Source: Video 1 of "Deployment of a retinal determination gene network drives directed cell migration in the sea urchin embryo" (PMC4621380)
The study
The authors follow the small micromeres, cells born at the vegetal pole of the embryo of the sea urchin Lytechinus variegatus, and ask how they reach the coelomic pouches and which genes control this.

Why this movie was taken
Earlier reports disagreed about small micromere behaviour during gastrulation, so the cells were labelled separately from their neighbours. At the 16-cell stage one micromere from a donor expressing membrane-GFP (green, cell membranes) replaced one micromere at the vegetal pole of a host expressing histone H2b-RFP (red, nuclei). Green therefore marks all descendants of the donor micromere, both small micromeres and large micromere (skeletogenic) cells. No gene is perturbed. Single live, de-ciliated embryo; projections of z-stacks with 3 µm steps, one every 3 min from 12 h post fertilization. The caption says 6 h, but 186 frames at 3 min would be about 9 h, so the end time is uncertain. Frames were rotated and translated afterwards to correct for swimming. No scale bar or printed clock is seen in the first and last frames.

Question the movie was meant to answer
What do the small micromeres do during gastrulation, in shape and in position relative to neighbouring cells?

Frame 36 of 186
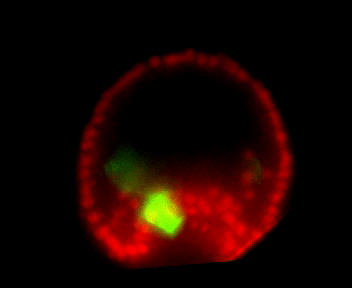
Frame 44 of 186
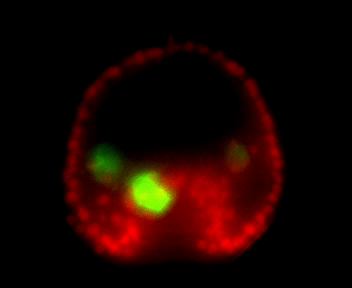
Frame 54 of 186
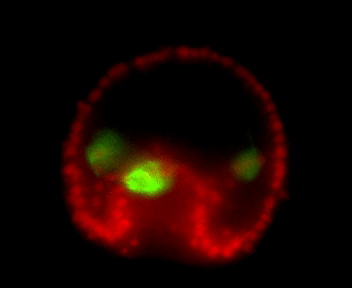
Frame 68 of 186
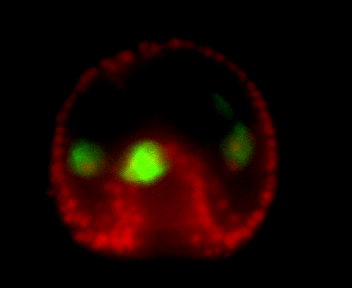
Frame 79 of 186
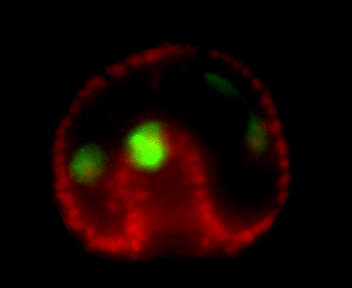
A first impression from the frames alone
Host nuclei lie within donor membrane-GFP clusters, so GFP may spread through a shared syncytium as well as by donor cell migration. Frames: the far cluster begins as host H2b-RFP nuclei with only a trace of GFP (about frames 16-27). GFP then fills in among those nuclei (36-54), and the cluster is larger and brighter by 138-164. Reddish nuclei sit inside smooth GFP outlines on both sides, and no boundaries between donor and host cells are resolved. Established: skeletogenic cells fuse into a syncytium in which cytoplasm and some membrane components can be shared. Inference: some GFP could have reached host cells by fusion. GFP on both sides would then not prove that donor cells migrated to both sides, which weakens the free-allocation reading in the summary. The gradual GFP gain could serve as a live readout of fusion. Depth changes and newly arriving donor cells remain alternatives.

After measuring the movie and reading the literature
Donor label fills far host skeleton-cell cluster
In one sea urchin embryo given one green-labelled donor cell, green label appears beside and then over host nuclei of the far skeleton-forming cluster, which fits the cell fusion the source paper already states, although the film cannot show how the label got there.

Skeletogenic cells of the sea urchin gather in two ventrolateral clusters and fuse into a syncytium. One donor micromere with green membranes was placed in a host with red nuclei; the first reader saw host nuclei inside green clusters and proposed that fusion could carry the label.

The tests that would settle this (a donor nuclear label, photobleaching, blocked fusion, z sections) cannot be run here. No fusion event, donor nucleus or crossing cell is resolved, and there is one embryo and no second movie.

The visible sequence holds. Far-side host nuclei are in view before any green is detectable (frames 1-15). A dim cell-sized patch then appears beside them and grows. Nuclei carrying green rise from 3 of 68 nucleus-observations at frames 16-35 to 35 of 43 at frames 41-50, while the patch covers 7-15% and then 32-43% of the surrounding disc, so the change exceeds chance overlap. These are repeated views of a handful of nuclei. A stricter cut speaks against 'inside': only 5 of 43 nuclei at 41-50, and 22 of 53 at 51-70, lie in bright green. Many are at the rim. The near cluster shows overlap too (45 of 48 at 58-80), but was green from the start.

Summed far green rises from 703 to about 53,000 by frame 60, falls to 29,000, and reaches 100,000 by 161-170; the small-micromere reference shows no such trend. Nuclei visible first argue against focus as the sole cause, but falling red contrast means depth may shape the curve.

I think fusion contributes (about 70%), mainly because the authors say so for this movie and because fusion is established here. The route is not shown. The first patch matches one or two early donor cells, favouring arrival then local fusion (about 50%). Against this, no crossing cell is seen, and by frame 60 far green exceeds 20 such cells when only 8 labelled progeny are expected, which needs synthesis, depth or transfer. Near-side signal rises during the main far-side gain, then falls; this is confounded and decides nothing.

So the reader's caution, that green territory need not equal donor-cell territory, is reasonable; that fusion carried label across is untested. As a live fusion readout the gain is confounded.

The nearest paper is the source itself: it states fusion of donor with host cells and dilution of label, and Figure 1C shows the dim clusters. Only the two-phase far-side time course is additional, from one projected embryo. Low interest.

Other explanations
1. Syncytial transfer only (about 20%). For: no green cell crosses the visible corridor; near-side signal falls from about 122,000 (frames 51-55) to 78,000 (86-90). Against: it was rising (71,000 to 122,000) while the far side gained most, and the far side also fell during the later decline; no thread is seen; limited protein mobility in this syncytium is reported; the patch begins cell-sized. The near measure contains small-micromere halo and later cropping, so it decides little.
2. Donor cells overlying host cells, no fusion (about 20%). For: projection; only 5 of 43 nuclei in bright green at 41-50; continued GFP synthesis could supply the gain. Against: fusion is established in this lineage and stated by the authors.
3. Depth, focus or scaling as the whole cause (about 10%). Against: RFP nuclei seen before GFP, reference without matching trend. For: RFP contrast of cluster nuclei falls from about 28 to 14-17 by frames 46-54 (ectoderm from about 36-43 to 24-27), so the cluster's depth may change; the dip and second rise could be depth.

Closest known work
PMC4621380 (source, opened): nearest; same embryo, same fusion of donor with host skeletogenic cells and label dilution. What is left is only the measured far-side time course in one embryo. PMC8903837 (opened, passages): PMC filopodia fuse into one syncytium; KirrelL required in L. variegatus and S. purpuratus; no donor-label kinetics in the passages read. PMC13200730 (opened, passages): PMCs fuse during gastrulation (citing Hodor and Ettensohn 1998, 2008) and mobility of proteins and mRNAs in the syncytium is limited (citing Khor 2023). Hodor and Ettensohn 1998 and Khor 2023 did not come up in the search and were not opened.

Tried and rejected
Colour bleed and global gain: rejected, except the frame 165 spike. Simple move into focus: rejected as sole cause. Chance overlap of nuclei with the patch: rejected for the change at frames 36-50 at the loose cut, not at the strict cut. Crossing cell or thread: 0 seen, but weak negative, since chroma compression may hide weak green over strong red. Signal conservation between clusters: inconclusive. Frames after about 178 are cropped.

